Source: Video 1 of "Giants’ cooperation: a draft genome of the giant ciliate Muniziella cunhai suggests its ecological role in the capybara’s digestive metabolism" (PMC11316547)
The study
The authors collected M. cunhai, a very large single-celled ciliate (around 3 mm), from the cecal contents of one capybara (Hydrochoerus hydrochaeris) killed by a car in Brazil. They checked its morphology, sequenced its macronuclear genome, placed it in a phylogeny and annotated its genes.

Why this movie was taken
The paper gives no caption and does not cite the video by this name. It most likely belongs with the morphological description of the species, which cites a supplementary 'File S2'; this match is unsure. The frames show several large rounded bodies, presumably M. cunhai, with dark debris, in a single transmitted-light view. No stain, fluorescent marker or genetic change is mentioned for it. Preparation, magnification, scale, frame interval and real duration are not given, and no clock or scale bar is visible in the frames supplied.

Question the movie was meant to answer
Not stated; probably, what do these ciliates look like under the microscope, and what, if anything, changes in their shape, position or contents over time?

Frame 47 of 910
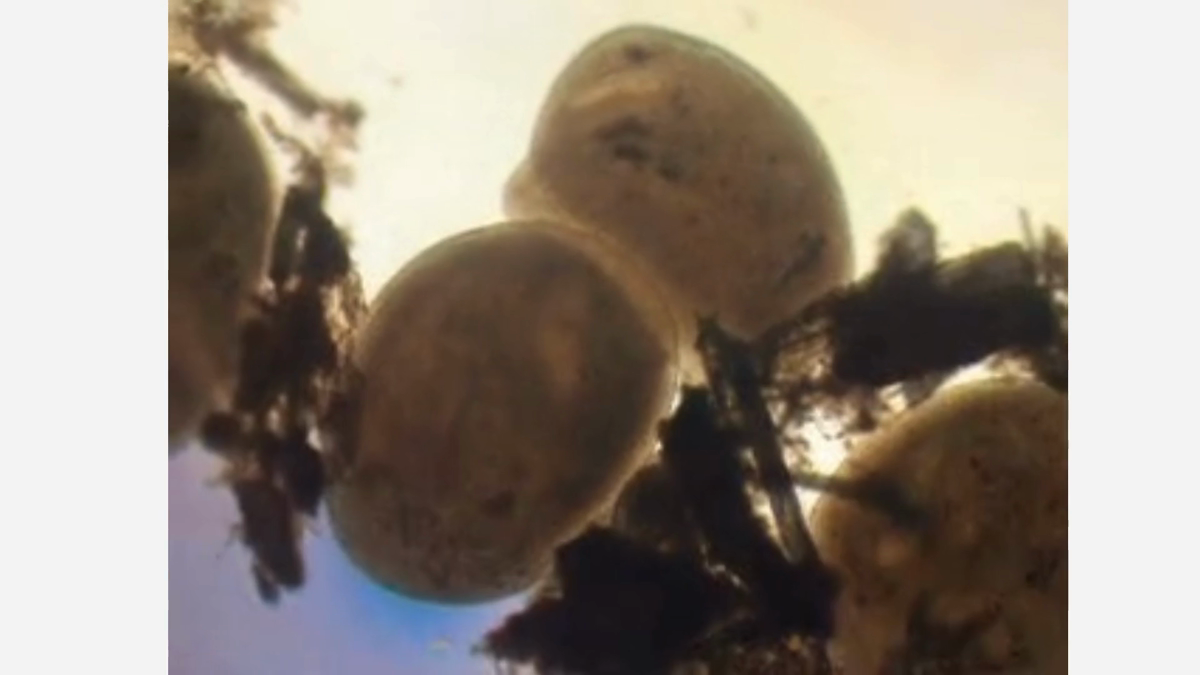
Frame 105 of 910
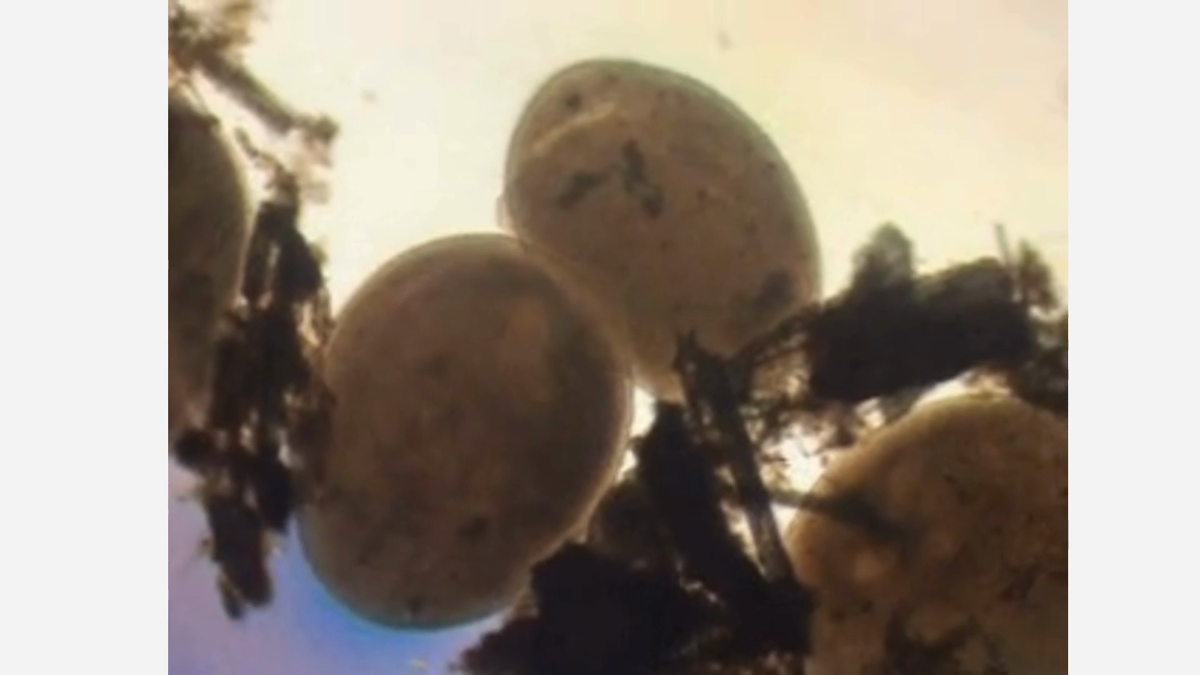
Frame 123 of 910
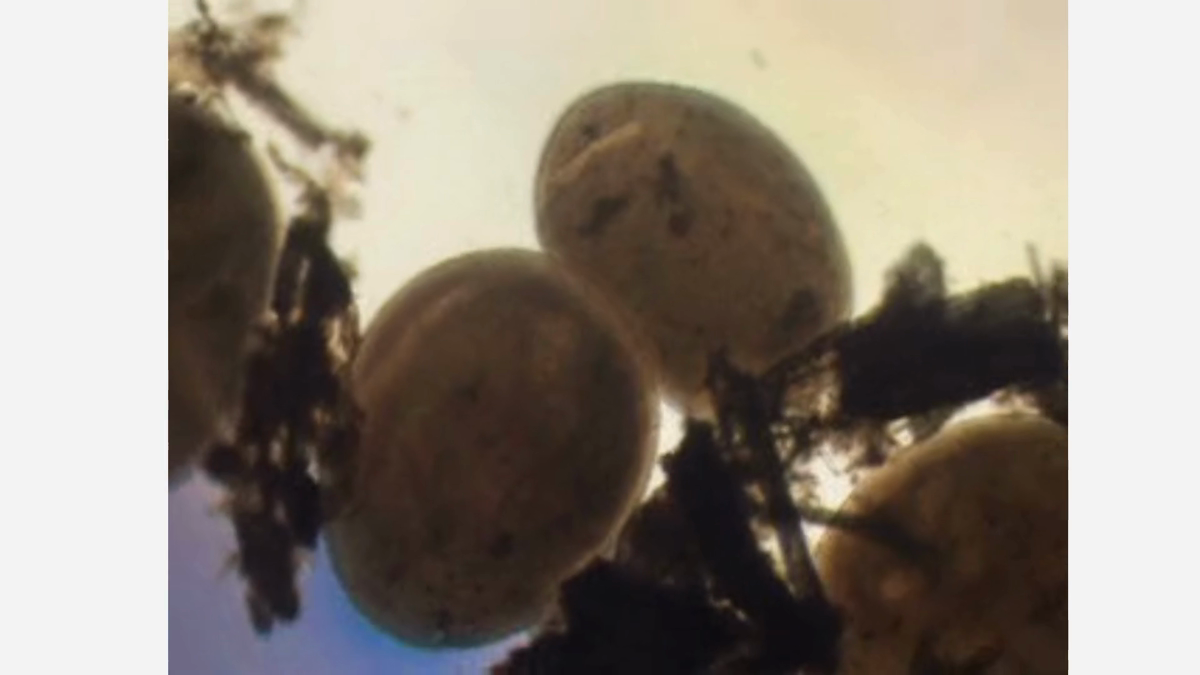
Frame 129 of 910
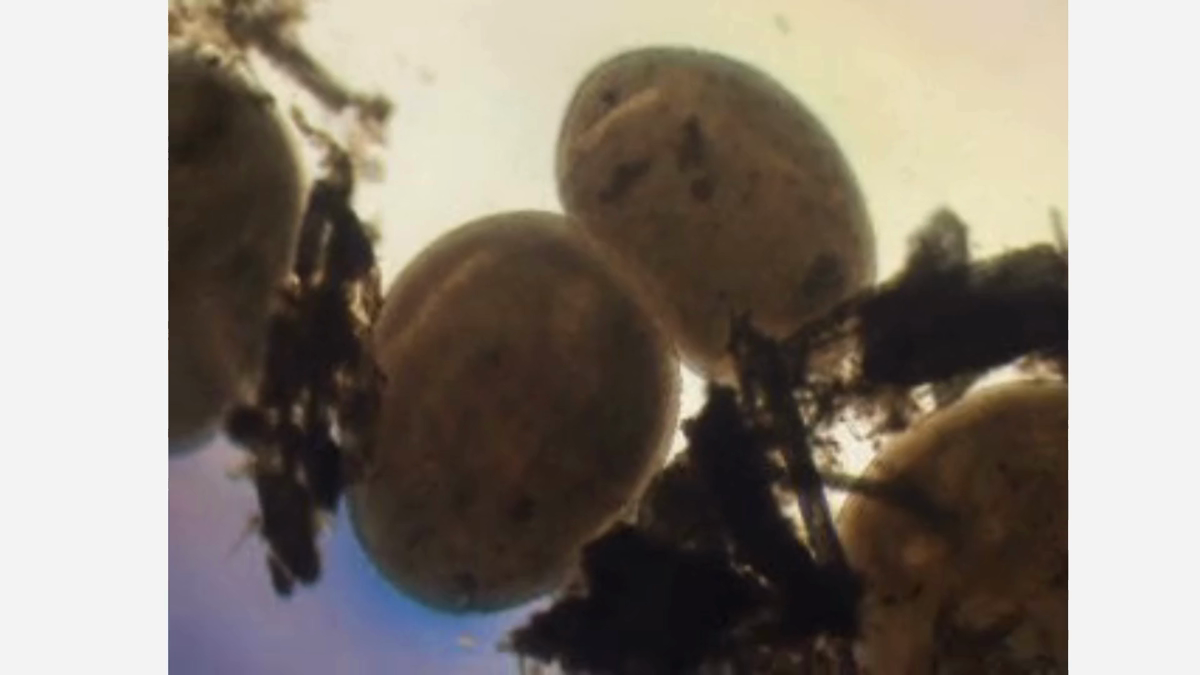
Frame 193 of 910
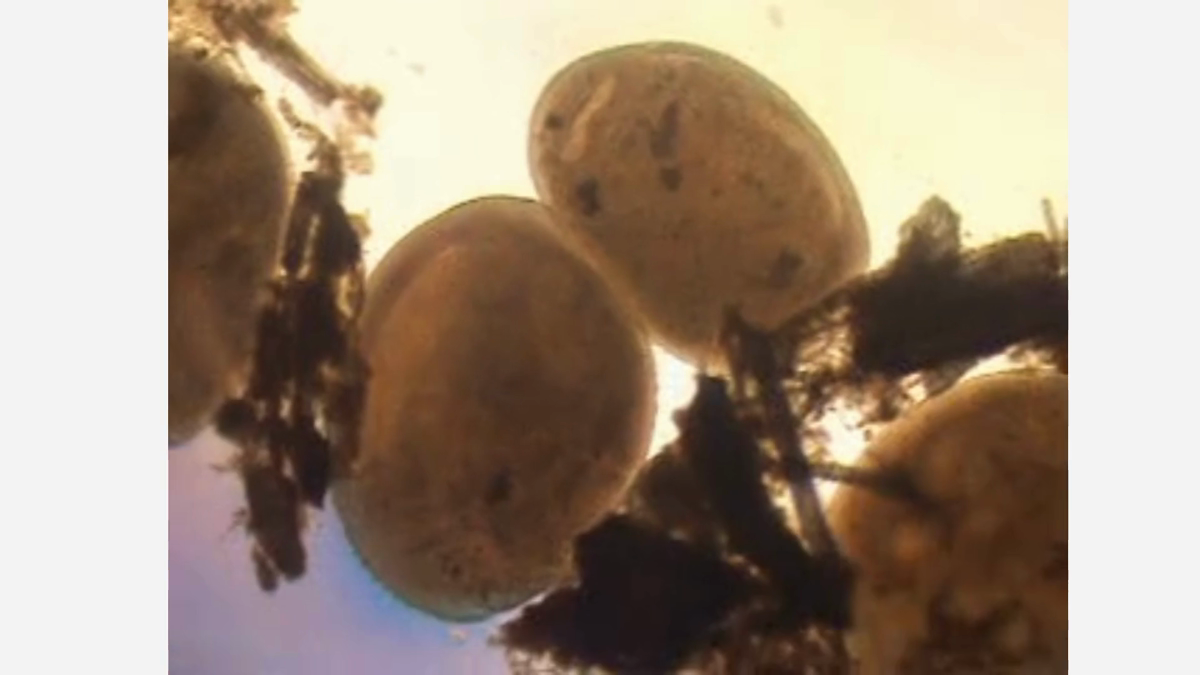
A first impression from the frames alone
One persistent cortical projection, carried round about every 465 frames, shows as a knob and then a cone. Seen: a knob beside the neighbour (tallest near frames 59 and 529) alternates with a blunt cone on the free side (near 306 and 768). The half-turn intervals are about 247, 223 and 239 frames, and the dark spot near the free end keeps the same phase each time. The body contour stays continuous across the cone's base, and the projection transmits more light than the body. Inference: this is a permanent thin ridge or oral lip rather than repeated protrusion, carried by a steady roll over nearly two turns. The background does not describe such a projection or a continuous in-place roll. A long lip would fit the vestibular groove known in pycnotrichid ciliates, but no mouth is identified.

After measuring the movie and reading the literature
A giant ciliate's mouth lip turning past
In one of four giant gut ciliates in view, a bump that shows first on one side and then on the other is most likely one permanent, see-through lip beside the mouth groove, carried round as the hemmed-in cell slowly rolls on its long axis.

Not tested, or against, first: no second movie exists; the mouth and the beating cilia are not resolved; the clear projection is seen in only one of four cells; and the one other cell that rolls shows just a low shoulder. Overall cell texture and texture flow did not settle the question, and knob times are by eye because both automatic measures failed.

Within those limits, the upper Muniziella cell does show what the reader described. A translucent cone peaks on its free margin at frames 307 and 761, 454 frames apart. A knob is tallest beside the neighbour near frames 53-65 and 537-555. A dark spot inside the cell swings with a period of 456 frames, and each cone comes near its maximum. The projection passes about twice as much light as the body.

A spot alone cannot separate rolling from rocking, so I tested the whole free margin. Its pattern matches best one turn later, in forward order (median correlation 0.56 at 455 frames, falling to 0.26 at 350 and 0.23 at 560). Mirrored frame pairs, which rocking predicts, match only at 0.21-0.31. By eye, band, hump, cone and sliver follow in the same order in both turns. Debris texture stays fixed, no frames are duplicated, and the first cone was rising before the exposure jump at frame 293.

The lower cell also rolls, more slowly: its pale band returns after about 660-700 frames, while a weak spot fit gives 750. Two rates in one field cannot come from the camera. The left-edge and lower-right cells showed no obvious change, so rolling is 2 of 4.

What the projection is comes from the source figure. Fig. 1b, a fixed cell, shows a clear dome at one pole, beside the label for the vestibulum and ending in a notch. The text describes a ciliated groove from the anterior region to the last third of the body, and a rod-shaped macronucleus in the anterior third. In the movie the projection lies toward the end with the pale rod. I infer a vestibular hood or lip (0.8).

The structure is therefore already pictured, though its lip is not named, and rolling about the long axis is ordinary in swimming ciliates (established knowledge; helical swimming in Tetrahymena). What may be new is small: an uncaptioned live record of an in-place roll with its period in frames. The older live descriptions were not open to me, and without clock or scale there is no physical rate.

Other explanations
Exclusive alternatives: (1) Repeated protrusion or contraction of a non-rotating cell: FOR, outline and tilt change; AGAINST, internal mark and whole free margin recur with the cone. 0.02. (2) Rocking: FOR, the spot alone would look the same and flow signs were mixed; AGAINST, mirrored frame pairs match poorly, 0.21-0.31 against 0.56, and the order of views is not reversed. 0.01. (3) Attached debris or another organism turning with the cell: FOR, its optical density differs from the body; AGAINST, smooth continuity with the cortex and the same clear dome in Fig. 1b. 0.03. (4) Exposure, focus, splice or camera artefact: AGAINST, stable debris, no duplicates, first cone rising before the jump at 293. 0.01. Within the permanent-structure reading: two separate bumps, one per side, cannot be excluded from silhouettes, about 0.08; a fold or ridge that is not the vestibular lip, about 0.1.

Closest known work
Nearest opened: PMC11316547, the source paper. Same: species, groove, clear dome beside Ve in Fig. 1b. Differs: fixed cell, dome unnamed, no roll or rate. PMC5971665 (opened, passages): Balantidium grimi, another trichostome with a long V-shaped vestibulum; no lip or rotation in the passages. PMC8531007 (opened, passages): Tetrahymena helical swimming, a free small cell rather than an in-place roll. PMC6974537 (opened, passages): trichostome review citing Fonseca 1939 and Ito & Imai 2000, the M. cunhai and capybara pycnotrichid descriptions; those originals could not be opened. PMC8187229 (not opened, abstract only): modelled ciliated swimmers spinning about the body axis. Left as new: only the live in-place roll and its period in frames.

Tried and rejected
Two automatic knob measures failed on visible knobs, so knob times are by eye. Whole-cell self-similarity gave no clean period. Median texture flow was mixed and partly disagrees with the spot; probably near and far layers overlap and the tilt changes (inferred). Lower-cell spot fit is weak: under 1.1 cycles, and frames up to 140 were left out. Conversion to seconds or micrometres not possible. First debris patch locked at zero shift in some frames, so the second was used.

